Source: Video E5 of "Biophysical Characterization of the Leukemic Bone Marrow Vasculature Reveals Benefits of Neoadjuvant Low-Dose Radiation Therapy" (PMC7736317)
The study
The authors use time-lapsed multiphoton microscopy of the skull (calvarium) bone marrow in live, anaesthetised mice, with compartmental kinetic modelling, to study marrow blood vessels and the transport of fluorescent agents in B-cell acute lymphoblastic leukemia (ALL) and after low-dose radiation.

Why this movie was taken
Most time-lapses in the study use 150-kDa TRITC dextran; this one uses daunorubicin, a much smaller (MW about 564), naturally fluorescent chemotherapy drug given intravenously. One C57BL/6 mouse bearing GFP+ BCR-ABL ALL was imaged. Colours are not stated for this movie: white/gray is probably daunorubicin fluorescence and blue probably second harmonic generation from bone collagen, as in the paper's other images. A separate GFP channel is not evident. Single panel; printed clock 00:00:00 to 00:20:03 (read as h:min:s). Scale bar 100 µm.

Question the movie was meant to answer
Can this imaging follow a small fluorescent drug in the marrow, and where and when does its signal change?

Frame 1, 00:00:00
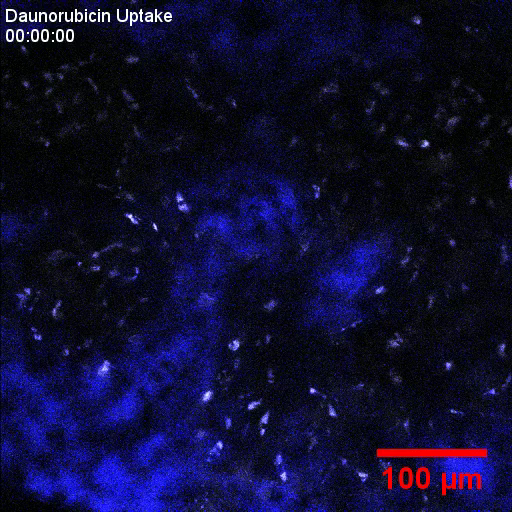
The calvarial marrow is soft blood-forming tissue lodged in cavities of the skull bone and threaded by sinusoids, wide thin-walled vessels through which blood cells and solutes exchange. In this mouse it also carries BCR-ABL leukemia, although no separate GFP signal identifies the leukemic cells here. Bone collagen, probably the source of the second harmonic signal, marks patches of bone around and between the darker marrow spaces.

Daunorubicin probes how a small drug leaves blood and enters cells. It is an amphipathic weak base, known from other work to cross membranes, intercalate into DNA and collect in acidic organelles, while efflux pumps can expel it. It should therefore leave vessels and bind in cells far more readily than 150-kDa dextran. DNA binding partly quenches its fluorescence, so brightness is not a direct measure of dose.

At clock zero the marrow appears to be at or near its pre-uptake baseline: no vessel lumen stands out as filled, and the space between cells is almost dark. Scattered cells roughly 10 µm across already shine, some elongated or bearing short processes. These are probably autofluorescent macrophages or other stromal and myeloid cells, though very early drug uptake cannot be excluded, as the injection time is not shown.

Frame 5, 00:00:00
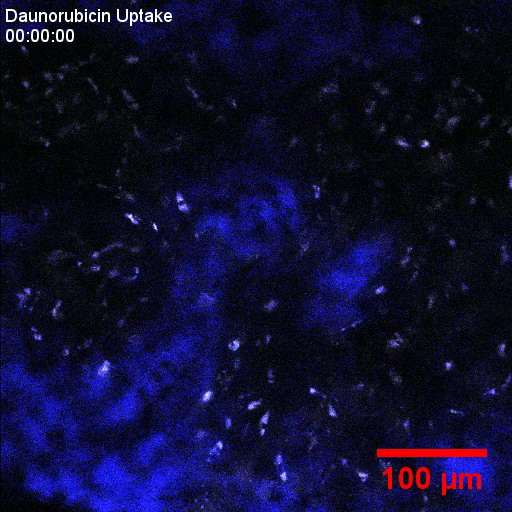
The marrow shows no change here, and none should be expected: the clock still reads 00:00:00, so this is the same starting moment held on screen. The stillness therefore says nothing about how fast daunorubicin arrives or whether cells are taking it up.

The starting state does offer one clue to the source of the early signal. At least one rounded cell beside the bone has a mottled, partly ring-like signal around a dimmer centre, rather than an evenly filled nucleus. That pattern fits fluorescent material in the cytoplasm, such as the lipofuscin-rich granules known in macrophages, and so mildly favours the autofluorescence reading. It cannot rule out early drug, because daunorubicin trapped in acidic organelles would also lie outside the nucleus, and DNA-bound drug is partly quenched. A later rise above this baseline would be the better evidence of uptake.

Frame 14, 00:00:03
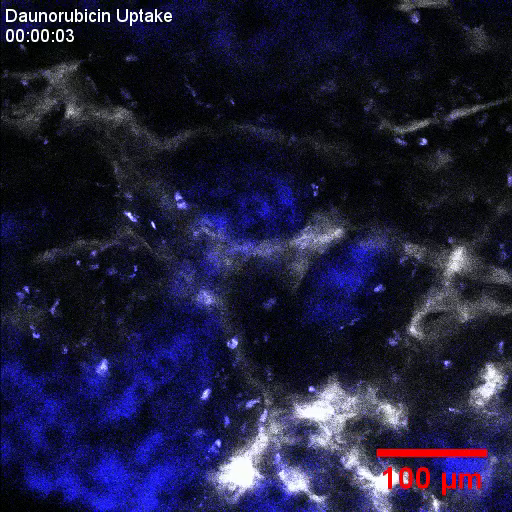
Daunorubicin has reached the marrow in the blood. Within three seconds by the clock, its fluorescence outlines a branching, joined network, probably sinusoids and their feeding and draining vessels, that was invisible before and partly skirts the bone patches. Blood flow is the likely carrier, because diffusion alone could not spread even a small drug across hundreds of micrometres this quickly.

Filling is uneven. The marrow at the lower edge is already intense, while many other branches are faint. Those branches may receive the bolus later, carry less blood or lie out of focus; one frame cannot separate these.

Most marrow between vessels stays dark, so the drug is still mainly intravascular. The hazy margins of the brightest region could be early leakage or out-of-focus vessels.

The cells that shone at the start keep their places without clearly brightening. They therefore predate this bolus, which strengthens the autofluorescence reading and makes early drug uptake unlikely as their source.

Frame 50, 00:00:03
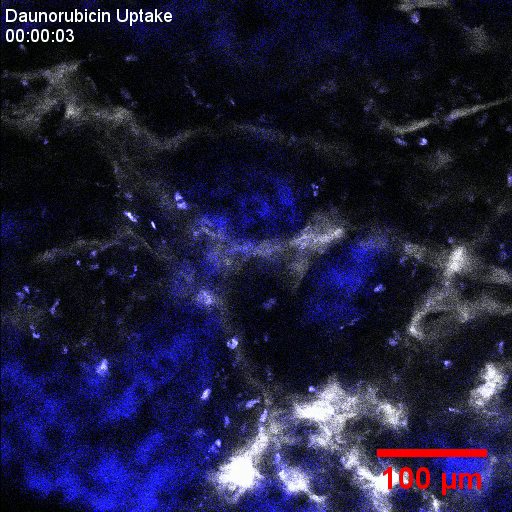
The marrow shows no change here: the clock still reads 00:00:03, so this is the same instant of drug arrival held on screen. The steady pattern therefore cannot tell us whether daunorubicin is being retained in vessels, leaking out or entering cells.

The held moment does show how unevenly the vessels are built. Toward the right, the drug signal loops around a dark core roughly 10 to 20 µm across, probably a sinusoid dividing and rejoining around a small island of marrow cells, though drug sticking to the wall of a single vessel could look similar. Near the upper right, a thin, straight segment is more like an arteriole or narrow capillary than a wide sinusoid, but its shape alone cannot settle this.

The island's core and the marrow beside the intense lower region remain dark, so they are useful places to look for later spread of drug beyond the vessels.

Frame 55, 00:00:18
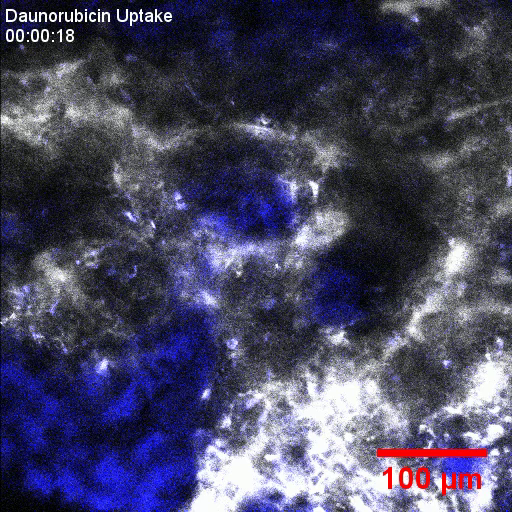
Daunorubicin is now escaping the vessels into the marrow, while the vessels themselves are still filling. Over these 15 seconds its signal roughly doubles along the branches that filled first and rises about fivefold in the marrow between them, most convincingly to the left of the central bone, where the collagen pattern is unchanged. The intense lower region has also expanded across tens of micrometres. A small drug can diffuse that far in this time, so leakage through sinusoid walls is likely, though late-filling vessels and out-of-focus light probably add to it.

Toward the right, the tissue has probably shifted in depth: the right-hand bone's collagen patch has changed shape, and bright baseline cells beside the thin upper-right vessel have gone. The missing half of that vessel and the filled-in right-hand loop therefore cannot be read as one vessel emptying and tissue filling.

Mineralised bone gains little signal. The smooth dark zone between the central and right-hand bones includes a place where collagen shone 15 seconds earlier, so at least part of it is probably bone rather than unsupplied marrow. Beside bone near the lower right, compact bodies of roughly cell size have newly brightened, perhaps endothelial, perivascular or marrow cells binding drug; their identity is unknown.

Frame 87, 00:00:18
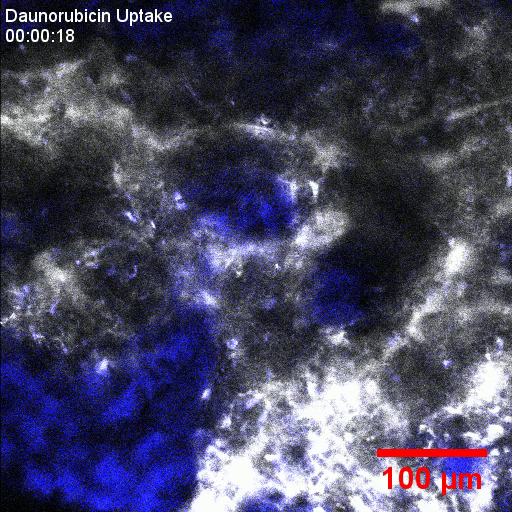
The marrow shows no change here: the clock still reads 00:00:18, so this is the same instant held on screen, and it says nothing about whether daunorubicin is still leaking out or already being retained.

The held moment shows why the dark zone beside the central bone looks like bone. It is smooth and almost featureless, and it borders collagen-rich bone. Bone can be dark in this view because second harmonic signal weakens where collagen fibres are unfavourably oriented or lie out of focus. If part of it is marrow after all, later filling would point to slow delivery; lasting darkness would fit bone but would not prove it.

Within the intense lower marrow, small rounded gaps remain darker than their surroundings. These could be cells that have taken up little drug so far, or nuclei in which DNA binding quenches its fluorescence.

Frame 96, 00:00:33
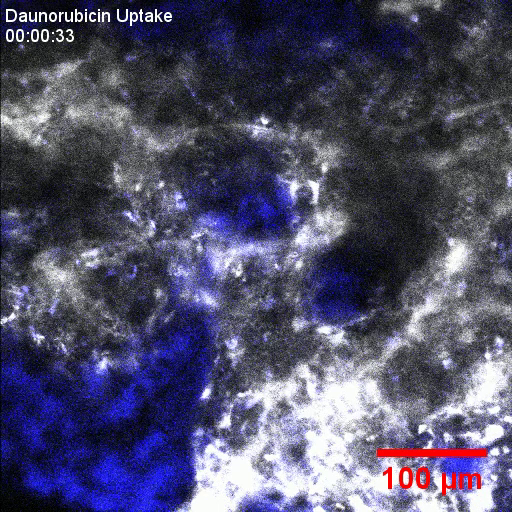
Daunorubicin is still accumulating, and it is now rising faster outside the vessels than inside them. Over these 15 seconds the branches that filled first gain under a tenth and the brightest right-hand vessel only a few per cent, while the marrow between vessels gains about a quarter. Continued escape from plasma that is no longer rising steeply would produce this difference. The bone pattern stays in register, so a focal shift is an unlikely cause.

Many compact spots and short strands also sharpen and brighten between the vessels, as expected if cells and other structures have begun to bind drug. Some of this signal follows tissue borders. A thin line now traces the lower margin of the right-hand bone patch, and a bracket-shaped signal beside the central bone partly encloses a dark core. Endothelial, perivascular or bone-lining cells could be holding drug there, but nothing identifies them.

The smooth zone beside the central bone stays dark, mildly favouring bone over slowly supplied marrow. The lower marrow remains near saturation, so further accumulation there could go undetected.

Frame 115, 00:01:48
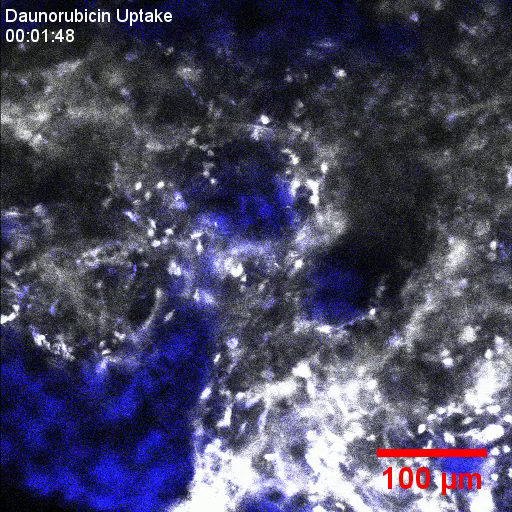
Daunorubicin is shifting from a diffuse plasma and tissue pool into fixed cellular stores. Over these 75 seconds the haze along the vessels fades gradually, while compact bodies, many about 5 to 8 µm across, emerge around the central bone and in the marrow to its left, brightening steadily in place. Falling plasma drug with continued binding explains both trends. The bone pattern holds broadly steady, making the focal shift suggested earlier a less likely main cause.

The bodies' size and compactness suggest nuclei with DNA-bound drug, though clustered acidic organelles or small whole cells remain possible. Some are elongated or follow edges: the bracket beside the central bone has broken up into separate bodies, and beads extend the line along the right-hand bone. Endothelial, perivascular or bone-lining cells, which meet the drug early, are candidates; leukemic cells cannot be identified.

Even the lower marrow has dimmed enough to reveal separate bright bodies between darker gaps, so its earlier glow was partly transient drug rather than all retained.

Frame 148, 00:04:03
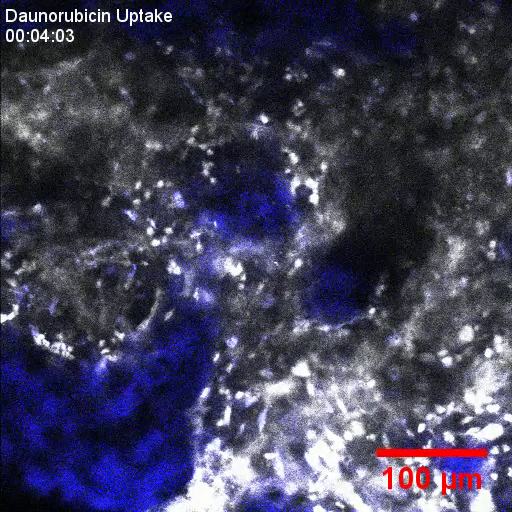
Daunorubicin keeps draining from the vessels while its cellular stores are still filling slowly. Over these 135 seconds signal falls by about a sixth along the right-hand and upper-left vessels and by nearly a third along the thin upper-right vessel, probably as plasma drug redistributes to the rest of the body. Collagen signal also dims by about 8%, so some of every decline is a loss of detected light rather than of drug. The marrow between vessels falls little more than collagen does, so drug that has already left the vessels is mostly staying.

Compact bodies hold their place and their brightness despite that loss, and they stand out more strongly from their surroundings; a few above and to the right of the central bone become clearer. Tight binding with some continued uptake would explain this.

Retention is not universal: part of the line along the right-hand bone weakens, so that signal was probably partly transient drug at the tissue border. The smooth zone beside the central bone darkens further instead of filling. Its earlier faint haze was therefore probably out-of-focus light from nearby drug, which again favours bone. The saturated lower cells could still be accumulating drug unseen.

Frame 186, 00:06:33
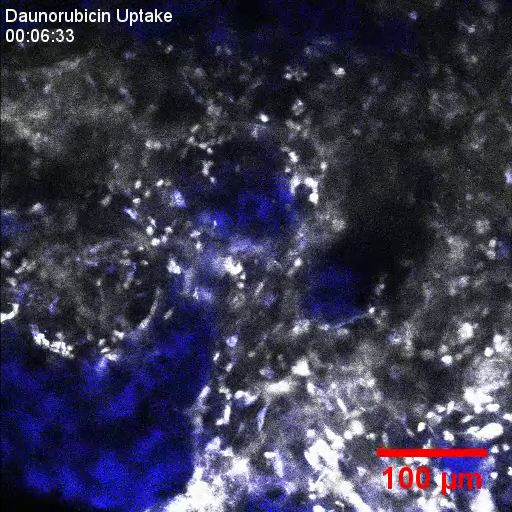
Daunorubicin is still leaving the vessels and the lower marrow, while its cellular stores hold. Over these 150 seconds the right-hand vessels lose more than a quarter of their signal, the haze between the lower bright cells nearly a fifth and the upper-left vessels about a seventh, against a 7% loss of collagen signal that reflects imaging rather than drug. The fall is gradual, without any abrupt step. It fits a small drug whose plasma level is declining and whose loosely held part returns to blood, faster in some places than in others.

The compact bodies around the central bone and along the bone margins keep their positions and brightness even as collagen dims, and no clear new group appears. They therefore behave as stationary cells or nuclei holding bound drug, perhaps with a slow net gain. Many in the lower marrow are near saturation, so modest gains, efflux or bleaching could be hidden there.

A fine part of the line along the right-hand bone persists, suggesting some retention at that border, perhaps in flattened lining cells.

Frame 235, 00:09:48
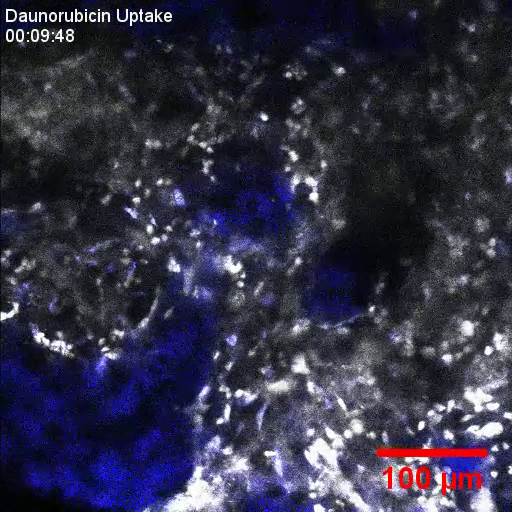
Daunorubicin washout is now confined to a few places. Over these 195 seconds collagen signal falls by about 13% across the field, an imaging loss that also dims the drug, and most of the marrow fades by the same amount or less. Two sites lose about twice as much: the vessel junction between the central and right-hand bones, and a patch near the right edge of the lower marrow. Drug is probably still leaving a vessel or a loosely held tissue pool there.

Strongly bright bodies only tens of micrometres from that patch persist, so neighbouring structures hold the drug very differently, probably because some bind it to DNA or trap it in acidic organelles. Two broad bright masses in the lower marrow, below the right-hand bone, also become less glaring without moving. Their dimming is roughly what the shared light loss predicts, and they began near saturation, so it is not evidence that these cells are losing drug.

Across the rest of the field, compact bodies lose no more than collagen does. Their drug is therefore retained, and a small continued uptake is possible. No clear new group of labelled cells appears.

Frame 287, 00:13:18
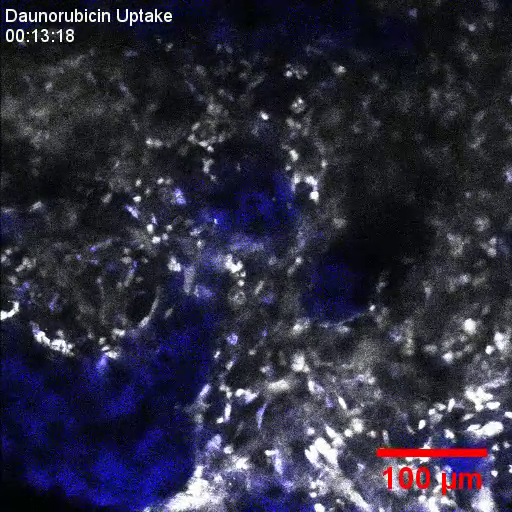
Daunorubicin has reached a plateau in the marrow. Over these 210 seconds collagen signal falls by about 10% across the field, and the drug signal in marrow, vessels and most compact bodies falls by about the same. Collagen does not wash out, so nearly all of this fading is a shared loss of detected light, not clearance. The two broad masses below the right-hand bone follow it too. The patch near the right edge of the lower marrow loses little beyond it, so its faster washout has slowed.

Compact bodies along the bone margins keep their positions, as expected for resident cells or nuclei with firmly bound drug. Between the central and right-hand bone, a rounded structure about 15 µm across stands out slightly better, with signal in a rim and a central spot, and it dims less than collagen does. It is probably a cell holding drug in cytoplasmic organelles around a dimmer, possibly quenched nucleus, although a small capillary in cross-section could look similar. In cultured heart-muscle precursor cells, daunorubicin collects in both the nucleus and cytoplasmic granules (PMC4768221).

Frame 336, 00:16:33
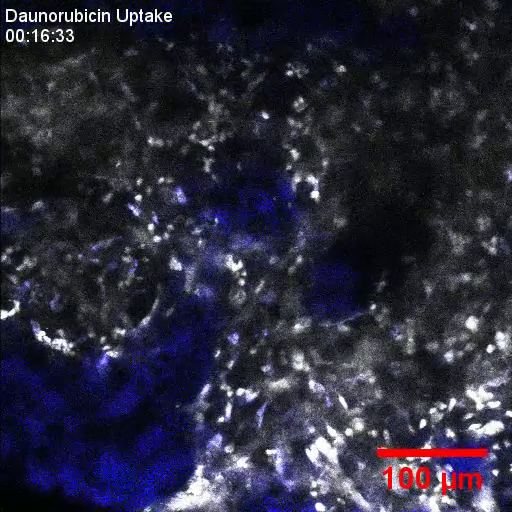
Daunorubicin in the marrow is at a steady state: over these 195 seconds its signal falls only as much as collagen's, about 9%, and no new group of labelled cells appears. Mineralised matrix cannot change in minutes, so this parallel dimming is an imaging loss and gives no evidence of clearance. The bone pattern stays in register to within about a micrometre, so drift is small. Loss from cellular stores must be slow, or roughly matched by uptake, although saturation still hides small changes.

The rounded structure between the central and right-hand bone keeps its rim and central spot, so it is a stable cell or vessel profile rather than a passing blood cell.

Several fixed bodies, including a slender one beside the lower-left bone, emit in both the drug and collagen channels. These are cells that already shone before the drug arrived, whereas most bodies that brightened afterwards add almost nothing to the collagen channel. They are therefore probably broadly autofluorescent cells, such as macrophages, and not every persistent bright body should be counted as a drug store.

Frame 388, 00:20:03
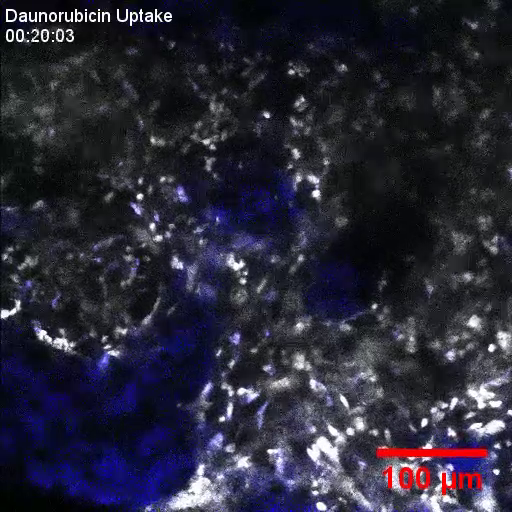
Daunorubicin distribution in the marrow has settled: over these 210 seconds the compact bodies keep their places, and the remaining haze dims only in step with collagen, by several per cent. That haze is not spent. In the marrow between vessels it is still about four times its level before the drug, so much of it is probably drug held in tissue and in cells out of focus rather than mobile drug on its way out.

Along the lower-left bone, a beaded row and a thin curved strand still line the marrow cavity, the strand bordering a dark oval about 25 to 40 µm across. The strand scarcely dims at all, so endosteal or vessel-wall cells may be holding drug there. The oval never filled brightly, even while vessels did, which argues against a drug-perfused lumen in this plane; an adipocyte, whose lipid droplet leaves little room for drug, is possible.

The movie therefore does follow a small drug: vascular arrival within seconds, spread into tissue within about half a minute, washout mainly from vessels over minutes, then patchy retention. Without a GFP signal it cannot show whether leukemic cells took up drug, and saturation and quenching prevent brightness from giving the retained dose.

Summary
Calvarial marrow exchanges solutes with blood through thin-walled sinusoids, and daunorubicin, a small, membrane-permeant, DNA-binding drug, crosses from plasma into tissue and cells. At 00:00:00 only scattered, probably autofluorescent cells shine. By 00:00:03 blood has carried the drug into a branching vessel network, with the lower marrow brightest. By 00:00:18 haze fills spaces between vessels, as expected from rapid leakage, although late-filling vessels, out-of-focus light and a depth shift near the right-hand bone complicate the comparison. At 00:00:33 overall signal is near its peak, and it is rising faster outside vessels than inside. From then to 00:01:48 compact bodies, many 5 to 8 µm across, brighten around bone and vessels while vessel signal begins to fall. These are probably nuclei or small cells binding drug. Vessels and part of the lower marrow wash out until about 00:06:33, and a few patches until about 00:09:48. Collagen signal also dims by about 45% between 00:00:33 and the end, with its pattern in register, so most later fading is a shared loss of detected light. Measured against collagen, drug in the marrow between vessels hardly falls after its peak, and compact bodies hold or slowly gain drug.

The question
The movie answers the question partly. It clearly shows that imaging can follow a small fluorescent drug: signal is absent from vessels at 00:00:00, outlines them at 00:00:03, spreads between them at 00:00:18, concentrates in compact bodies by 00:01:48, and remains patchy at 00:09:48 and 00:20:03. Signal lasts longest in compact bodies in the lower marrow and along bone margins, and fades most from vessels. In the paper's movie of 150-kDa dextran in another mouse with 8% ALL, vessels stay sharply outlined at first and the marrow between them brightens patchily over several minutes, which fits much faster escape of the small drug. Collagen dims there too, by about 40% in 15 minutes, so late brightness in either movie needs correction before it is read as clearance. The movie does not measure permeability or dose, because the lower marrow saturates, DNA binding quenches fluorescence and the early samples are sparse. Without a visible GFP signal it cannot show uptake by leukemic cells.

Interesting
1. Cells along bone may retain drug preferentially: a beaded row lines the lower-left bone from 00:01:48 to 00:20:03, dimming by under a fifth while collagen dims by about two fifths. Endosteal, perivascular or leukemic cells could form a local drug store. Confidence is moderate for retention, because part of the row is saturated, and low for identity. Osteoblast, endothelial and GFP reporters, with a nuclear dye, would test this.

2. Retention does not simply mirror first-pass delivery. The vessel junction between the central and right-hand bones fills at 00:00:03 and later loses about three quarters of its peak signal, while bodies at the central bone's right margin, not vessel-filled at first, stay bright. Binding or efflux may differ locally. Confidence is moderate, because the bodies saturate and the view beside the right-hand bone changed after 00:00:03. Unsaturated z-stacks, dextran co-injection and efflux inhibitors would test it.

3. Some cells shine before the drug arrives and persist in both channels, whereas most later bodies add almost nothing to the collagen channel. Similar scattered cells shine before injection in the dextran movie. They may be autofluorescent macrophages, and would inflate counts of drug-holding cells. Confidence is high that they predate the bolus, low on identity. Spectral or lifetime imaging before injection, with a macrophage reporter, would separate them.

